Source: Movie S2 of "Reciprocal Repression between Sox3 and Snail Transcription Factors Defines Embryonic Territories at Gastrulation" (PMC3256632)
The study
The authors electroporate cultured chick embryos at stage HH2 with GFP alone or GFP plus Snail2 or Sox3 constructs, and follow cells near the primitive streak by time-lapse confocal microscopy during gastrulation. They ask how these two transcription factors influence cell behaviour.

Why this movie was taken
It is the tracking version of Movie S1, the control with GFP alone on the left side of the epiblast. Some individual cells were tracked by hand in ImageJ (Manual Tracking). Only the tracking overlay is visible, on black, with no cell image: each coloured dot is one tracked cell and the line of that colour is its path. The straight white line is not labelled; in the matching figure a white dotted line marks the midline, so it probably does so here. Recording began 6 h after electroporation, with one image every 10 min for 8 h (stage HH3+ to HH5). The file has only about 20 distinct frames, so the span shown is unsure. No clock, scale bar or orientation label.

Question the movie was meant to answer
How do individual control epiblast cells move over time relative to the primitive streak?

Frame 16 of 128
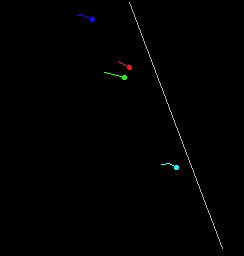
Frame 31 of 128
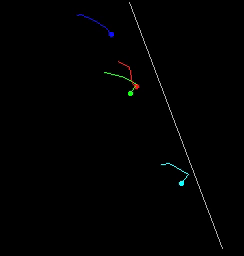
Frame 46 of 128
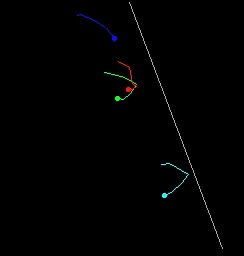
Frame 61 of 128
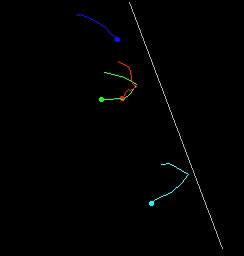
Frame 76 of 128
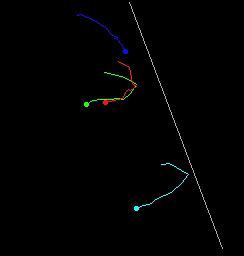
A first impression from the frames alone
Two widely separated control cells share almost the same mediolateral velocity history, reversing at the same sampled step. Frames: both cells move medially at similar speed up to frame 25, reverse in the same tracked interval (25 to 31), and then retreat by similar mediolateral steps, about 1 to 2 dot diameters each, until about frame 76. Earlier notes stressed the shared turning distance; the shared timing and speed are a separate observation. Established: if ingression is decided cell by cell, nearby cells need not leave in step, let alone cells this far apart. Inference: the reversal may be partly a tissue-scale event, such as a switch in flow or a wave of release along the streak edge, with individual EMT less decisive. Chance is a real alternative: the cells began at different distances, only two turned together, and the third turned one interval later. Notes on Movie S1 say cells across the midline also move outward, which argues against drift alone.

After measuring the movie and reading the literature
Two cells turn together without a shared signal
Two far-apart cells near the chick primitive streak turn back in the same time step, but in the original movie they started about equally far from the midline while cells further out kept moving in, so a tissue-wide signal is not needed, though two cells cannot rule out chance.

During chick gastrulation epiblast cells converge on the primitive streak, leave the sheet and migrate outward. The first reader saw two distant control cells turn in the same step and suggested a tissue-scale event. A proper test, reversal-time clustering over many cells, could not be run: automatic linking loses outgoing cells and depth was not imaged.

The shared turn is real for 2 of 4 tracked cells: green and cyan reverse between file frames 24 and 31. Their retreat steps are broadly alike, but 2 of 3 approach steps differ about two-fold. The correlation of 0.87 falls to 0.42 within the retreat.

The raw movie changes the premise that they began at different distances. The tracks register on Movie S1 with all dots on bright cells, but the line in S2 is placed and angled differently from that in S1. Many labelled spots lie beyond the S2 line in the lower field. Against the S1 line green and cyan start at 48.9 and 46.7 px and turn at 27.3 and 29.0 px; red starts at 31.3 and turns one step earlier. Lines fitted to the label edge give near-equal starts in 3 of 4 images; the worst fit does not. Equal distance and travel time would make a shared turn ordinary.

A reversal of the whole field is contradicted: 5 of 5 bright blobs followed from over 40 px out kept moving inward during the retreat (8 of 9 with looser linking), as the kymographs show. Drift is unlikely, since right-side cells move oppositely.

Several results go against simple arrival. Blue came as close as the others and did not turn, so 3 of 4 cells fit. Turning steps predicted from blue's motion depend on the edge chosen and miss. Bulk inward flow slowed in the reversal interval (9.2 to 4.0 px per image), and 3 of 5 near-edge blobs, red included, went outward in that window. An edge-confined release or shared slowing is therefore untested, and chance cannot be separated from arrival.

In three other embryos, all with altered Snail2 or Sox3, no exact repeat of the pattern appears: turns at 12-15, 7-20 and 14-40, though most cells in two of them turn within 3 steps.

The paper plots these paths and describes convergence, ingression and exit; I found no timing. Voiculescu et al. 2014 tracked chick HH3+ cells and reported that cells arriving together need not ingress together. In mouse about half leave within 30 min of a neighbour.

The finding is ordinary. Distances to the S2 line should not be trusted.

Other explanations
1. Chance on a coarse clock with four hand-picked cells: about 0.25; not separable from arrival with two matching cells.
2. Tissue-scale event. A reversal of the whole field is contradicted (5 of 5 distant blobs inward). A common slowing, or a release confined to the streak edge, is untested: bulk flow at 45-80 px fell from 9.2 to 4.0 px per image and blue from 7.3 to 1.6 in the reversal interval, and 3 of 5 near-edge blobs went outward. About 0.08.
3. Stage drift or uneven sampling: along-axis motion is partly shared across the line in images 3-5, but mediolateral motion is opposite (right side -2.1 to -2.6, left up to +9; only 4-7 right-side spots). May alter speeds, does not cause the turn; about 0.02.
4. Red/green identity swap where they meet (images 3-5): dots stay on bright cells but a swap is not excluded; it would change only which cell is the partner.

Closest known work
Nearest: PMC4029171 (Voiculescu 2014, passages opened): chick HH3+, tracked nuclei every 10 min; most cells ingress within 1 h of nearing the streak, 'cells reaching it at the same time do not necessarily ingress synchronously', EMTs 'seem stochastic'; also a Nodal community effect. Same stage and question, with 3D data. What is left as new: only that two distant cells in one embryo share a step, which is not a result.
PMC10171865 (mouse, passages opened): 48% of tracked ingressing cells leave alone, 52% within 30 min of adjacent neighbours; co-timed departures are ordinary. Differs: mouse, adjacent cells.
PMC1885949 (chick, passages opened): GFP streak cells migrate outward; no ingression timing.
PMC3394114 (review, passages opened): cells flow from lateral positions to the streak and mesoderm migrates out; no synchrony passage found.

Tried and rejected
Spot matching agreed with hand tracks within 3 px in 22 of 35 self-consistent matches (50 tested), failing mainly on outgoing cells; used for bulk flow only. Blob linking recovered 0 of 3 turning control cells at its 9 px limit (6 complete tracks) and 1 of 3 at 12 px (14 tracks): its inward tracks agree with the kymographs, but its outward counts are unreliable and biased low. Kymographs do show the known outgoing pair. Velocity correlation was rejected as evidence of coupling. Predicting turns from blue's motion failed.

